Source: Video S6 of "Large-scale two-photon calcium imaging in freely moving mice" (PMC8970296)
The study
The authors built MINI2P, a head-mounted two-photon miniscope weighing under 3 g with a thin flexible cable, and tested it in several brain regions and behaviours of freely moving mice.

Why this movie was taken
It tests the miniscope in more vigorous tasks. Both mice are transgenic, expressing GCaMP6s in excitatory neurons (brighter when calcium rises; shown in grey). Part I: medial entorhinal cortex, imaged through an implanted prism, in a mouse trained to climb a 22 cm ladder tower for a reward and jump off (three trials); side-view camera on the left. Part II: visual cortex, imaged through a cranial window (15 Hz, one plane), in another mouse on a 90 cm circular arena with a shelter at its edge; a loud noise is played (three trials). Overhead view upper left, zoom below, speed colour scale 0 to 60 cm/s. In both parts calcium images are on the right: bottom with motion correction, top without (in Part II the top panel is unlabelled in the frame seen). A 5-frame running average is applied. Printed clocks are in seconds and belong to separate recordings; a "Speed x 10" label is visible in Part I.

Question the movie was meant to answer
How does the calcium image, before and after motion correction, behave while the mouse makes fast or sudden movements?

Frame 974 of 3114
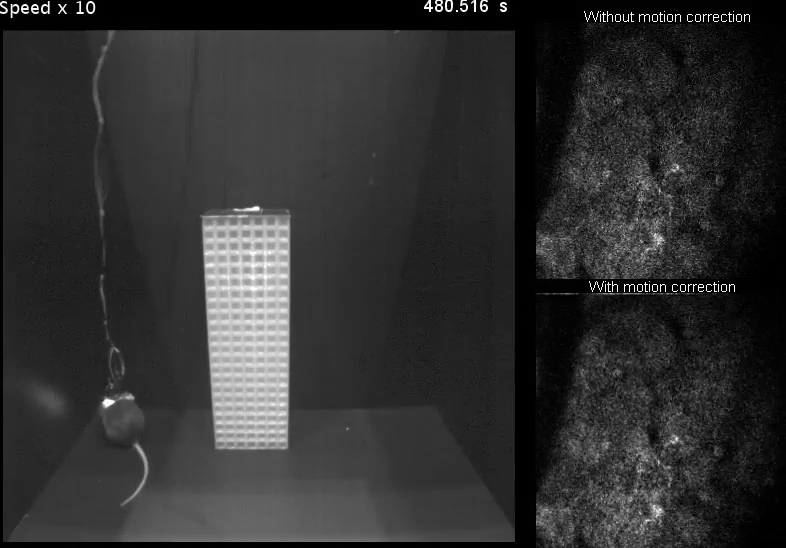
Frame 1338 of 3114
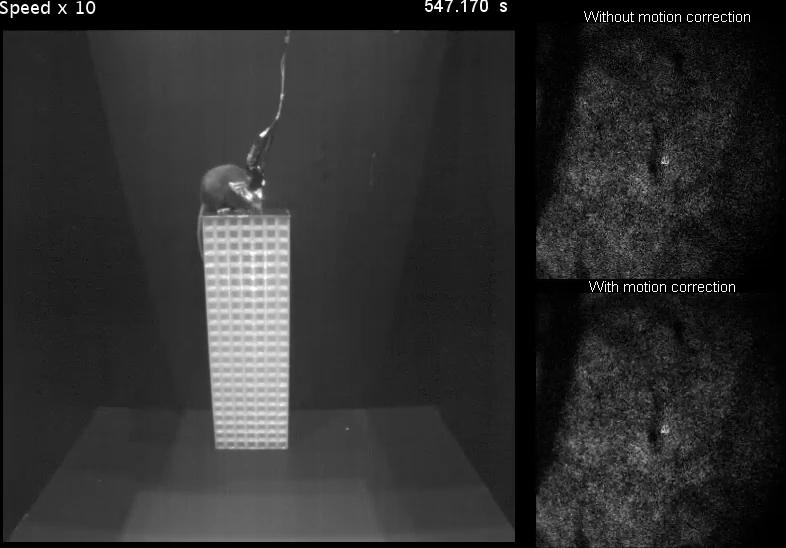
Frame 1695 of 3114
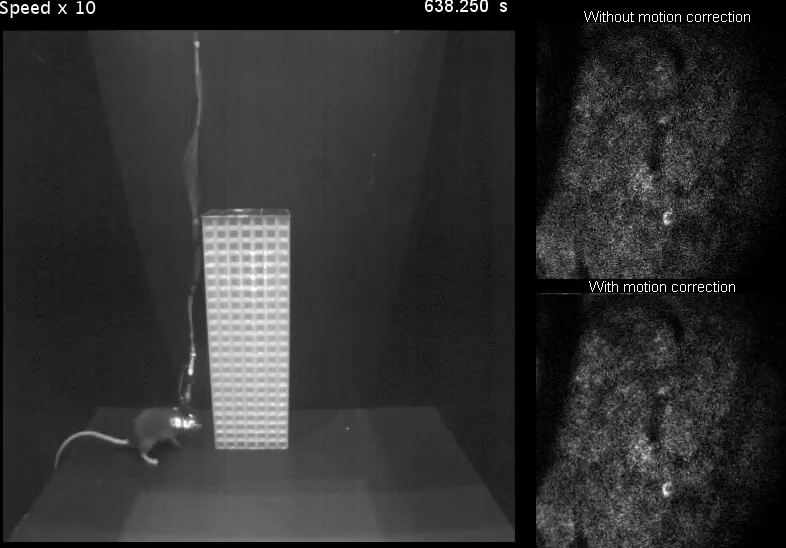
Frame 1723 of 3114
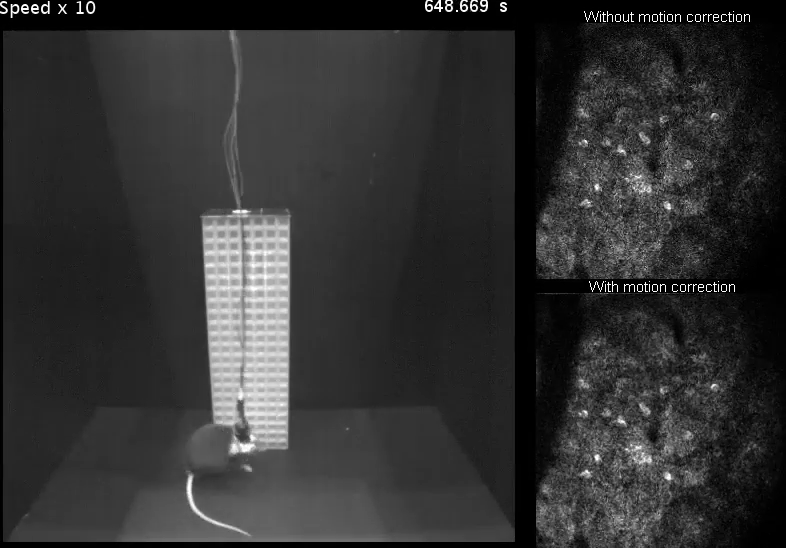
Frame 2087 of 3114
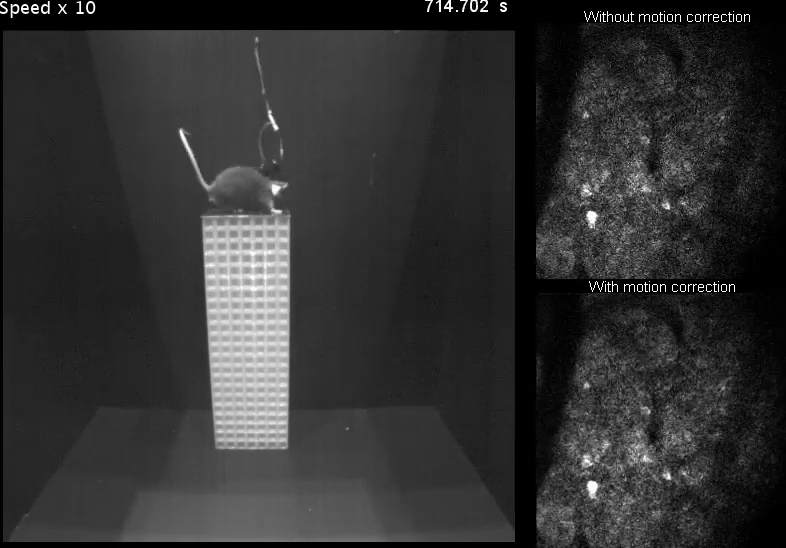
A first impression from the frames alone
Entorhinal population activity falls during the head-down lean and rises again around take-off, in all three jumps. Seen: many sites are lit at the platform edge, the count drops within about 1-2 s as the mouse hangs head-down, then recovers around take-off and landing. The order holds in three of three jumps. Established: MEC cells depend on position, heading and speed, and head-direction tuning can change when the head pitches far from horizontal. Inference: the lean may be a period of weakened spatial or heading drive that returns at the leap. The lean also gives the largest raw tissue shift, so a small focus change could cause part of the drop.

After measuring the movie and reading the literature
Entorhinal cell groups switch as mouse jumps
In three of three jumps by one mouse, the set of lit entorhinal neurons seen at the tower edge fades and a different, partly repeatable set lights up around take-off, so the image dims briefly in between; hanging head-down does not explain the dimming.

The first reader saw entorhinal activity fall while the mouse hangs head-down and return at the leap. A dip in field brightness is present in three of three jumps, with its minimum 0.7 to 1.0 s before take-off (52.9, 51.7, 54.8 grey levels) and a return to 60-65 around take-off and landing. It is weak in jump 1: the bright "edge" frame there belongs to a ten-times-speed stretch, the lit-site count goes only from 23 to 21, and the depth (7.5%) barely exceeds dips during climbing (6.1-6.6%).

The posture link fails. In jump 2 the minimum comes while the animal is stretched over the edge, and brightness recovers as it tips down; in jump 3 activity peaks as the lean begins. The trough is at climbing level, not silence. Entorhinal movies without jumps show dips of similar size.

What does change is which cells are lit. In three of three jumps the edge pattern has little in common with the take-off pattern (r 0.08-0.22), while take-off patterns resemble each other (mean r 0.43; random epochs 99th percentile 0.28). The difference survives resampling of the 145 sites (0.37, 0.21-0.52). Repeatability is partial: six sites are on at all three take-offs where 0.9 is expected. Exact time-locking is marginal (0.42 against 0.41).

Focus is the main caveat, since tissue shift is large at the edge and relaxes at take-off, and most of the take-off pattern appears as it relaxes. But none of 176 non-jump frames at the same small shift matches the take-off pattern above 0.25 (jumps reach about 0.5), and none of 11 non-jump frames at large shift matches the edge pattern above 0.16. Lateral position alone therefore does not reveal these cells. Axial position is untested; no static marker or z-stack exists here, although the authors describe a z-drift check (Fig S2D).

I infer that the dip is the gap between one group's decaying calcium signal and the next group's rise. Whether place, posture, speed or action drives the change is untested, and the data are one mouse and three jumps.

The paper already reports the single-cell side: platform and jump cells, Fig 6E. It does not plot the dip or the population switch. Wall climbing lowers entorhinal rates in rats, a different effect. This is a modest extension of a known result; raw traces from all 11 jumps would settle whether the jump group starts before take-off.

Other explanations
1. Head-down pitch weakens spatial or heading drive (original reading; about 8%). For: J1 and J3 troughs occur while hanging; edge-to-trough loss is broad (37 vs 27, 70 vs 3, 66 vs 12 sites down vs up). Against: J2 timing; trough no lower than climbing; different sites return. Pitch itself was not tracked.
2. Focus or coupling change from cable pull (about 10% as main cause, about 30% as contributor to the brightness dip). For: raw shift is largest (3.2-3.6 px) during edge and lean; brightness vs shift r -0.82 (J1), -0.65 (J2), -0.17 (J3), and -0.94 pre-jump in J2; background dims too; most of the rise in take-off-pattern match (from 0.14-0.28 to 0.43-0.49) comes as the shift releases. Against: pre-jump r is -0.10 and +0.66 in J1 and J3; J3 is brightest (65.0) at 2.4 px; the 25% brightness rise precedes 25% shift release in 3 of 3, by 0.12-0.34 s, comparable to the sampling error; vessel ratio (0.53-0.60) and structure (0.72-0.80) are steady; plane control above. The authors state that they checked components for z drift (Fig S2D). J2 alone cannot separate focus from activity.
3. Ordinary fluctuation (about 10% for the dip). For: J1 depth near climbing dips; similar dips in S1 and S5; marginal timing null. Against: trough at -0.7 to -1.0 s in 3 of 3 and a take-off pattern absent in 176 non-jump frames.
4. Speed splice exaggerates J1: shown; the bright frame 817 is x10.

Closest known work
PMC8970296 (source, opened; nearest): same task, reports platform-preferring and jump-preferring MEC cells. Left as new: the brightness dip, its time relative to take-off, and the population-level change of pattern.
PMC6410878 (opened): rats climbing a wall, entorhinal mean rate 1.4 to 1.1 Hz and weaker speed coding. Same: body plane affects entorhinal rate. Differs: upward climbing, spikes, no jump; our dip does not track pitch.
PMC8553607 (opened, passages): grid cells in a 3D lattice, spatially stable but irregular fields; no jump match in the passages read.
PMC7160108 (abstract only): head-direction cells tuned to azimuth and tilt in mouse thalamus and retrosplenial cortex.
PMC10319800 (abstract only): momentary actions represented across four rat cortical areas; not MEC.
Ten searches used; those on jumping found no closer paper.

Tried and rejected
Speed-label classifiers failed; replaced by a clock rebuilt from printed times, which drifts by up to about 1.2 s cumulatively against printed times in the frames compared, so only within-jump x1 intervals are used. Site count at Z>3 was too blunt (J1 shows no drop). Leans without a jump: six over-edge candidates in frames then counted as x10, mostly near jumps; no usable control. Block-wise uniformity of the dimming was inconclusive in J1 and J2 (SD 0.043, 0.030 vs noise 0.041, 0.034) and non-uniform in J3 (0.071 vs 0.040); take-off brightening was non-uniform in all (0.085-0.097). Take-off similarity computed in dF/F was higher (0.53-0.57) but trough patterns also correlated (0.36-0.58), so the local-contrast measure was preferred.

